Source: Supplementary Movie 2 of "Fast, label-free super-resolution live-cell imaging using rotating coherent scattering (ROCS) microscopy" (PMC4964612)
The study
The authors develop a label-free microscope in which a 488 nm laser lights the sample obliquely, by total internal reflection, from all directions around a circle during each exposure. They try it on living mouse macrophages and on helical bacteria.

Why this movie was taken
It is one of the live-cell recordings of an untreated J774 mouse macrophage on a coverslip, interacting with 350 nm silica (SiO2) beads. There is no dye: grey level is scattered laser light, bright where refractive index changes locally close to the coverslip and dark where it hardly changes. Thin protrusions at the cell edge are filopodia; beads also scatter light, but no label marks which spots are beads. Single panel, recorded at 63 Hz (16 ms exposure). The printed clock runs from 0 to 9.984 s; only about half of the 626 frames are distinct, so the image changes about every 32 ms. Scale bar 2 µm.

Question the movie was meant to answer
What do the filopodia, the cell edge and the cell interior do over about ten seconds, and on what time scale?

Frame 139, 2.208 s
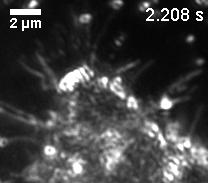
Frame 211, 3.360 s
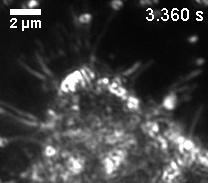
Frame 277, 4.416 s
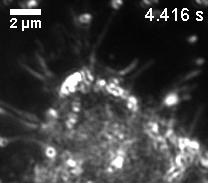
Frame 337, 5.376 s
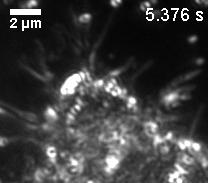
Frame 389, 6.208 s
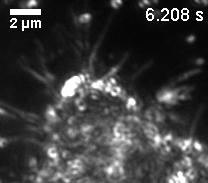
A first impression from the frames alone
One long-lived, regularly beaded structure turns, and its bead spacing appears to shrink. Frames: the column is nearly perpendicular to the corner at 1.7–2.8 s, becomes an oblique row of evenly spaced bars at 4.9–5.7 s, and breaks to a hook at about 6.2 s. It shows fine bars again at 7.1–8.0 s and persists as a bent strand to the end. Scale-bar estimates give bars about 0.5 µm apart early and about 0.3–0.4 µm later. Its corner end stays near the receding corner. Known: coherent light gives fringes on an inclined or curved thin object, and macrophages contain tubular lysosomes and mitochondria. Inference: a single tubular organelle tethered near the corner is turning and tilting. If the bars are height fringes, their spacing would be a label-free readout of its slope.

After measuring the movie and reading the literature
Beaded row inside macrophage: real, but not slope readout
In one live unlabelled macrophage (one row, one movie) a short line of bright bars appears behind the cell's corner and turns by roughly 20-25 degrees over about four seconds, but its bars switch between coarse blobs and a fine spacing near 0.36 micrometres instead of steadily shrinking, and nothing shows that it is one tilting organelle.

This concerns one row in one cell. The test that would settle its nature, a second wavelength or incidence angle or an organelle marker, cannot be run on this movie. What follows separates what is seen from what is inferred.

Behind the blunt corner a line of bright bars appears at about 1.6 s, leans over, and breaks at about 6.1 s. Its fitted tilt goes from 8° to 34°, although the fit gives 8° even before the row exists, so the early angle leans on the eye. Against eight other interior windows the row stands out above the 90th percentile only in three stretches, about 1.4 s in all, because bright plaque can score as high. After 6.1 s it does not stand out. A bright spot moves inward and partly back, but the tracker could have hopped.

The spacing does not shrink progressively. Two or three blobs 0.54-0.73 µm apart give way at 4.4-5 s to bars near 0.36 µm, which hold their places until 5.7 s; coarse spacing returns after 8 s. The spectral estimate shows no trend at all. Bars lie roughly across the row, off by 2-13° at 2.9-6.1 s, but poorly aligned at the start and end, and near one fixed direction whenever they are fine.

The tilting-tube reading is unlikely. The reflected beam is blocked, and a simple model rod under evanescent light gives no bars at any slope tried. Subcritical light with a strong mirror wave does give bars of about this spacing, so the idea is not excluded. My preferred account, several discrete scatterers moving together with interference sharpening or splitting their images, also has a mark against it: none of four randomly lumpy model rods reproduced the regular bars. Evenly spaced points did, which keeps a string of 350 nm beads alive. My width comparison against beads was faulty and is withdrawn.

Bars of this general kind are seen by eye in three of five other movies. The fixed cell looks static but has equally strong fine texture. No second turning row was tracked.

The authors show the row without remark in Fig. 4d and describe interior speckle driven by living activity. The nearest later paper opened, PMC8975811, describes such interference in the same cell type. What is new is only the description of this single row.

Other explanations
1. String of touching 350 nm silica beads: about 17%. For: spacing 0.36-0.37 µm is 350 nm plus the few percent that the paper says ROCS adds; simulated points at 0.35 µm resolve into 5 bars. Against: spacing changes and bars vanish and return. My width comparison with isolated spots is withdrawn: the sampled maxima lay on the search-window edges, so they are not centred beads.
2. Unrelated scatterers joined by eye: about 12% for the whole row, more likely after 6.1 s, where the score is at background.
3. Fixed optical field or glare from the saturated corner: about 9%. For: bar normals stay at 127-133° in every fine-bar epoch while the row is at 114-122°. Against: normals were 104-114° at 2.9-4.8 s; simulated edge glare gave only weak 0.2 µm bars at 30-fold amplitude.
4. Single tilting tube with height fringes (first reader): about 7%. For: regular bars roughly across the row. Against: reflected beam blocked, so no deliberate reference wave; spacing reverses; a scalar model of a uniform rod gave no bars in any evanescent case: 5 of 5 slopes without a mirror wave and 12 of 12 slope/mirror combinations. Not excluded: with subcritical light and a 0.6 mirror wave the model gave bars 0.45 to 0.30 µm apart at rises of 1-1.5 µm, which overlaps the measured spacing. The model ignores multiple scattering.

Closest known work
Nearest, opened by keyword: PMC8975811: 100 Hz ROCS of J774 macrophages, fast vesicles and cortex dynamics, speckle as deformed interference images of object structure. Same cell type and method family; no turning barred row in the passages read.
PMC4964612 (source, opened): same movie, row visible unremarked in Fig. 4d; speckle from interior activity stated.
PMC12100722 (opened by keyword): coherent oblique images contain ringing, speckles and fringes, mostly removed by rotation, and fringes do not vanish entirely; nanoparticles, with a reference wave.
Search listing only, not opened: PMC6510761 (microtubule height by fluorescence interference contrast), PMC10081331 (confocal iSCAT in live cells), PMC8203412 (Rab10 tubules in RAW264 macrophages).
Left as new: only the description of this single row's turn and bar switching.

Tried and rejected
First fringe catalogue sat at its own 0.79 µm limit. The structure-tensor bar directions of the same call (6°, 143°, 162°, 168° while the row was at 98-118°) disagree with the row; I regard them as contaminated by row shape and surroundings, but they count against tight alignment. A check ran out of memory. The whitened catalogue is dominated by 0.23-0.32 µm texture in all movies, fixed cell included (99th percentile 25.0 fixed, 23.5 main), so it shows no live-specific fringe and no common 0.37 µm period. Bead-width control in a check is invalid (maxima on window edges) and is withdrawn. The four-window null check of a check flattered the row compared with a check. The reference-wave simulation gave no fringes, so it was no positive control; the mirror-wave model was. Simulations assume NA 1.2, index 1.37 and single scattering.

